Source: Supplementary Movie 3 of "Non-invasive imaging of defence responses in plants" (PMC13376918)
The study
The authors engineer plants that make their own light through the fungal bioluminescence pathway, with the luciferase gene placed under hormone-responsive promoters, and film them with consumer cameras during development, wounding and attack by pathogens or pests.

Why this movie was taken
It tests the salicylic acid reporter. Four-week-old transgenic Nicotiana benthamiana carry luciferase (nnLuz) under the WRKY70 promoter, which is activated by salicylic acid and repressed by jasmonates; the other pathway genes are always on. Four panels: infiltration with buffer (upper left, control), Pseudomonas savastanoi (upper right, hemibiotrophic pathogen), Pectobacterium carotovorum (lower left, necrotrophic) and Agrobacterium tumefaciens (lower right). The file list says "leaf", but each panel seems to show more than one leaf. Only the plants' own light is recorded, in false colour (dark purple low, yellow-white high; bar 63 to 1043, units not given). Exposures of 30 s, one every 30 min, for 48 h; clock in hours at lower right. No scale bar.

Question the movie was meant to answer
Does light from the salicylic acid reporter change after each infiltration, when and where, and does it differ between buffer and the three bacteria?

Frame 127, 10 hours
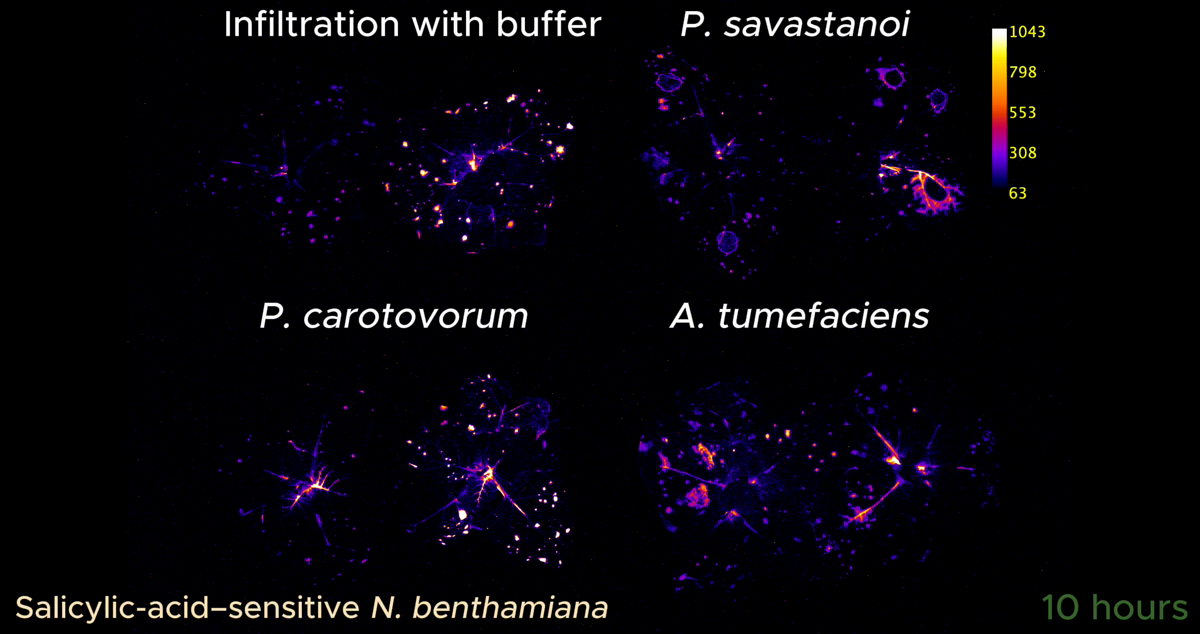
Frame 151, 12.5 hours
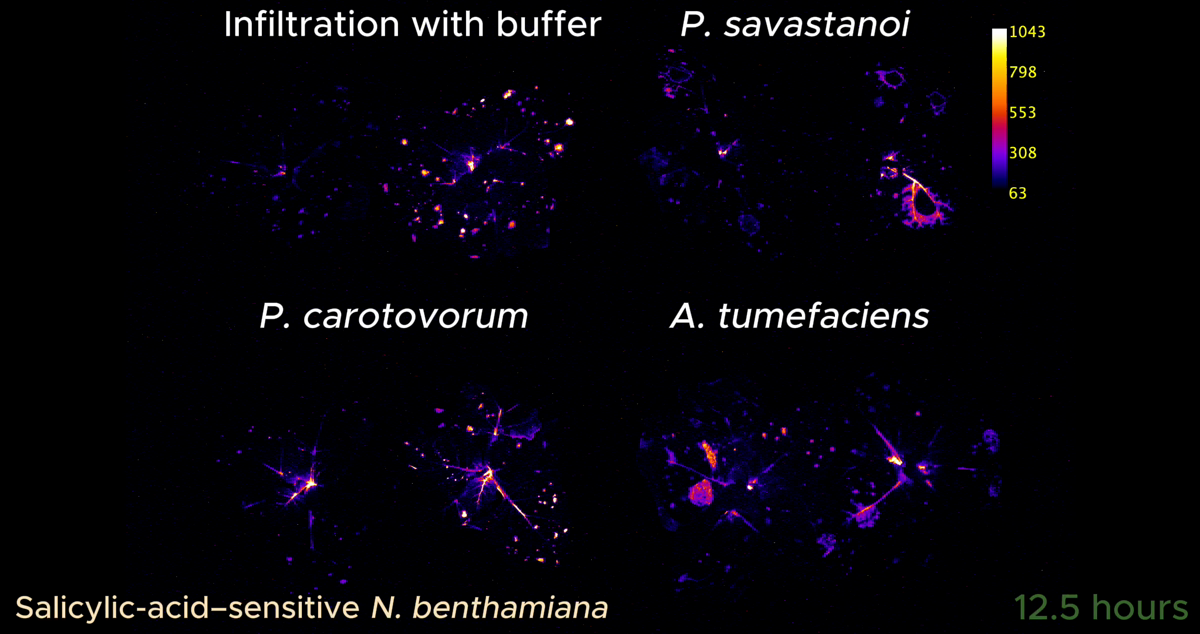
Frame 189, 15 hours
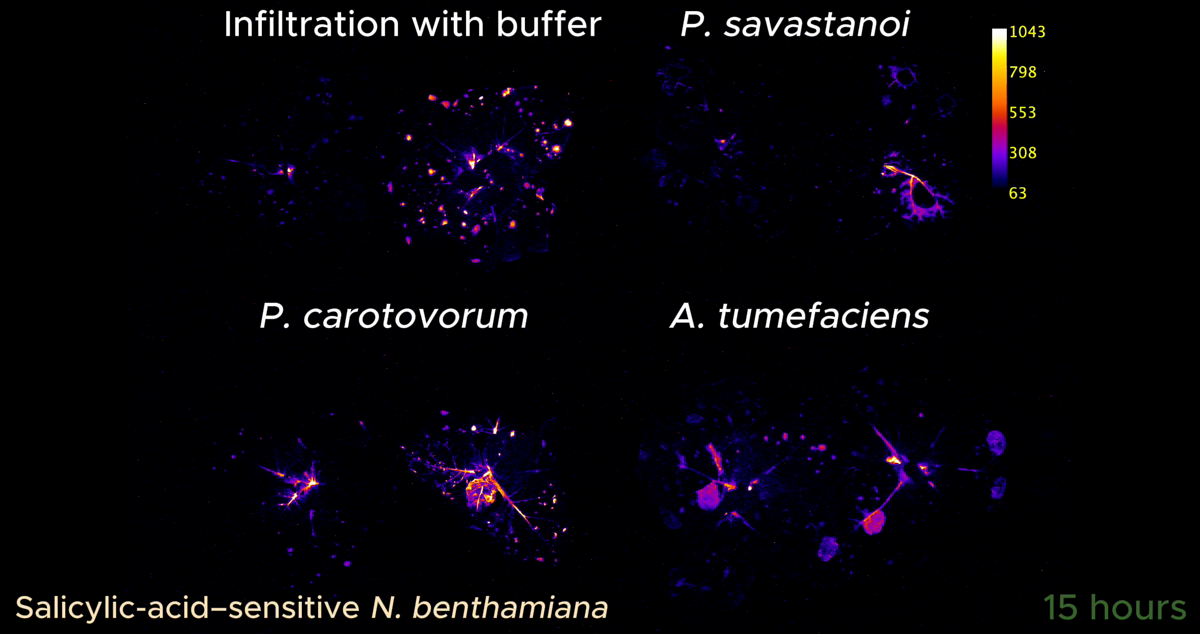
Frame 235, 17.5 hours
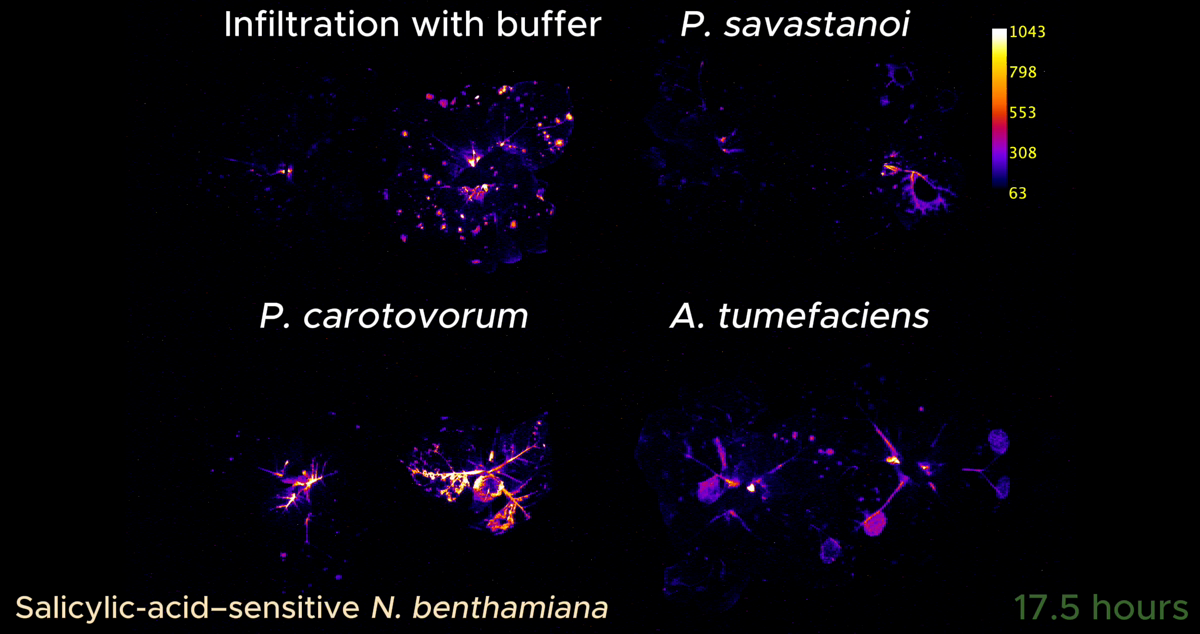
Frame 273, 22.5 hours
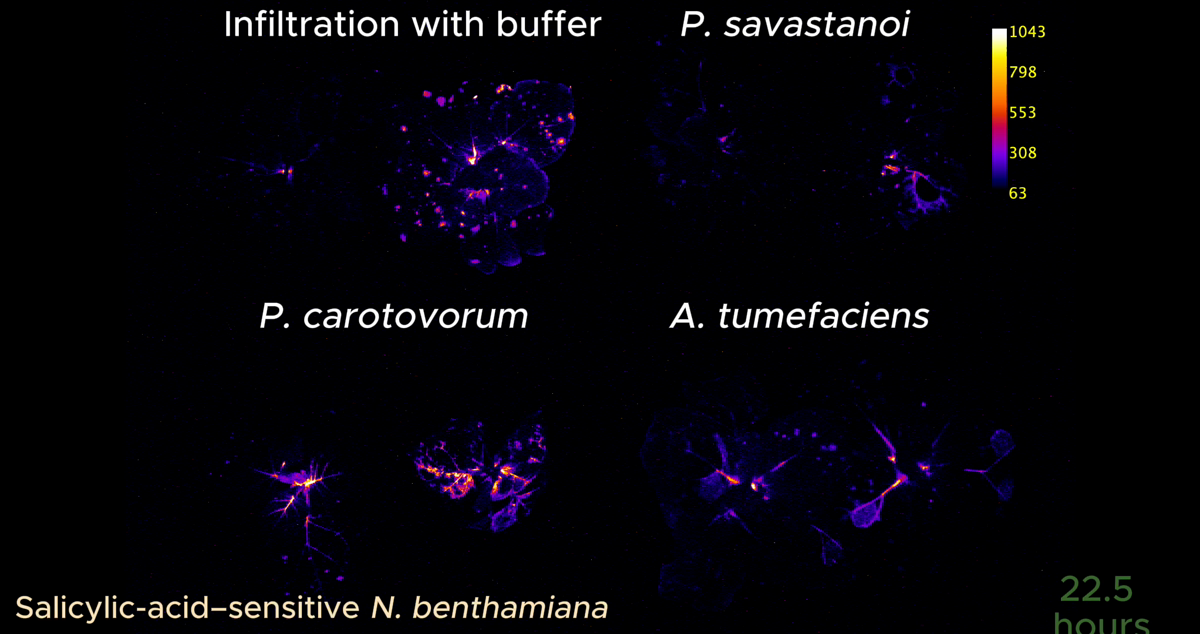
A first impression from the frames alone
Vein-first salicylic acid reporter flare in young leaves as older leaves of the same plant go dark. Seen: older leaves lose their foci and fold. Then the veins of a leaf beside the shoot centre light, its blade fills, and main veins and side branches of further leaves follow, reaching the top of the scale by about 17 h. The network breaks into fragments by about 22 h. Known: WRKY70 is normally induced by salicylic acid and repressed by jasmonates, so a strong flare against a necrotroph is not the simple expectation. Inference: bacteria in the xylem, a signal from dying leaves, or substrate released from rotting tissue and carried in veins could each give this order. The flare occurs in one plant only, and constitutive plants also showed some young-leaf brightening, so induction is not proven.

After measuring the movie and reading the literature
Young leaves flare after rot kills older ones
In one of two light-emitting tobacco plants given soft-rot bacteria, untreated younger leaves flared along their veins and blades after an infiltrated leaf had gone dark, but whether this reports salicylic acid is untested, because plants with an always-on luciferase also brighten and the paper describes the same kind of flare for its jasmonate reporter.

Soft rot by Pectobacterium macerates infiltrated leaves and then the plant. In one of two salicylate-reporter plants, an infiltrated leaf fades to almost nothing by frame 137. A small leaf beside the shoot centre, its midrib already glowing, then fills with light, and two larger neighbours follow. Whole-plant light rises from about 600 to 1660 while the adjacent buffer plant goes from 610 to 970. The network later fragments and goes dark. The flaring leaves carry no infiltration tag in the photograph. The second infected plant toppled, so it is not a replicate.

Two parts of the observation fail. 'Vein-first' is only visual: ridge and blade pixels share a median half-rise. And the clock is wrong. This movie has 192 distinct images where its sisters have about 93 for the same stated 48 h, and the supplementary figure's 25 h and 48 h panels match frames near 150 and 288, where the clock reads about 12.5 and 22.5 h. The flare is therefore at about 28-41 h.

Does it mean salicylic acid? The deciding tests (hormone and transcript levels, imaged bacteria, matched constitutive plants) cannot be run here. The indirect evidence is mixed. The jasmonate reporter flares earlier, in 4 of 5 leaf regions and 3 of 4 plants, and the authors report that as a systemic vascular response. In the constitutive line all 5 infected leaf regions rise 1.7-3.3-fold against 1.4-1.5 in buffer, but the two largest values start from a dip and shrink to about 1.7-1.8 from the first frame. A young-leaf region in the buffer plant of this movie also rises strongly. Against a purely general cause, spots in the WRKY70 plant rise 5-8-fold, and its panel has 3715 pixels above 3-fold against 1455 in buffer.

My reading, about even odds, is a systemic stress response in the last living leaves that raises light in general, with a WRKY70 share that could be large or small. Bacteria in the xylem may be the trigger; none are imaged. SA-side activity against this necrotroph would not be odd, since resistance to it can be induced by SA.

The source shows this plant before and after the flare in Supplementary Fig. 14A, without the peak and without comment. What is left as new is narrow: a later, WRKY70-reporter version of a published jasmonate-reporter event, in one plant. The practical by-products are the halved clock and a modest constitutive rise that the authors' reply to referees passes over.

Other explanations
1. True WRKY70/salicylate induction in systemic leaves. For: 5-8-fold local rise, excess over buffer, line responds up to 53-fold to SA. Against: constitutive leaves brighten; buffer young-leaf ROI rises about 4.9-fold; 1 of 2 plants; no SA or transcript for these leaves. About 0.25, not excluded.
2. Bacteria reaching young leaves through the xylem, light at the infection front. For: lit leaves later fragment and go dark. Against: bacteria not imaged. About 0.15 as the main cause; could also trigger either reading above.
3. Caffeic acid or luciferin released from rotting tissue and moved in veins. For: constitutive rise; the authors ascribe the constitutive line's light at infiltration sites to phenylpropanoid metabolism. Against: transport not shown. One mechanism within the best explanation.
4. Daily rhythm and leaf movement alone. For: buffer rise to frame ~245 and its young-leaf ROI. Against: whole-plant rise about 2.8-fold vs 1.6 in buffer. About 0.1.
5. Display or splice artefact. Rejected: builds over tens of images while other panels keep their own course; toppling explains only the second plant.

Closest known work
Nearest: PMC13376918 (source, opened): same pathogen, vein-marked flare in untreated leaves, but for the jasmonate reporter. Left as new: that a WRKY70 reporter plant does something similar, later (about 28-41 h after clock correction), in 1 of 2 plants.
PMC5570282 (passages opened): WRKY70 with WRKY54 lowers Arabidopsis resistance to P. carotovorum; resistance to it can be induced by SA as well as JA/ethylene. So SA-side activity is not a contradiction. Differs: mutants, no imaging.
Found by search, not opened: PMC3678301 (review, soft-rot pectobacteria), PMC10363767 (abstract: more caffeic acid gives more autoluminescence), PMC9237615 (jasmonate priming against P. carotovorum). Four searches found no SA or WRKY70 reporter wave in veins under soft rot.

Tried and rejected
- Ridge-versus-lamina half-rise: no difference, so vein-first is not measured.
- Point seeds along veins: several missed the vein, so no base-to-tip speeds are given; the 5-8-fold spots start near the display floor and are rough.
- A. tumefaciens ROIs that I first called young leaves: Supplementary Fig. 14A places the left one in an infiltration circle and the right one looks alike, so they are withdrawn as young-leaf controls.
- Constitutive 3.2-3.3-fold: inflated by a dipped baseline, so the claim that the constitutive rise equals the WRKY70 rise is withdrawn.
- Second P. carotovorum plant as replicate: toppled.
- Rhythm fits in Movies 1, 2 and 10 gave no usable period (59-80 images in the short movies; R2 0.12 in Movie 10), so the clock correction rests on image counts and Supplementary Fig. 14, matched by eye, with the main-movie rhythm as support.

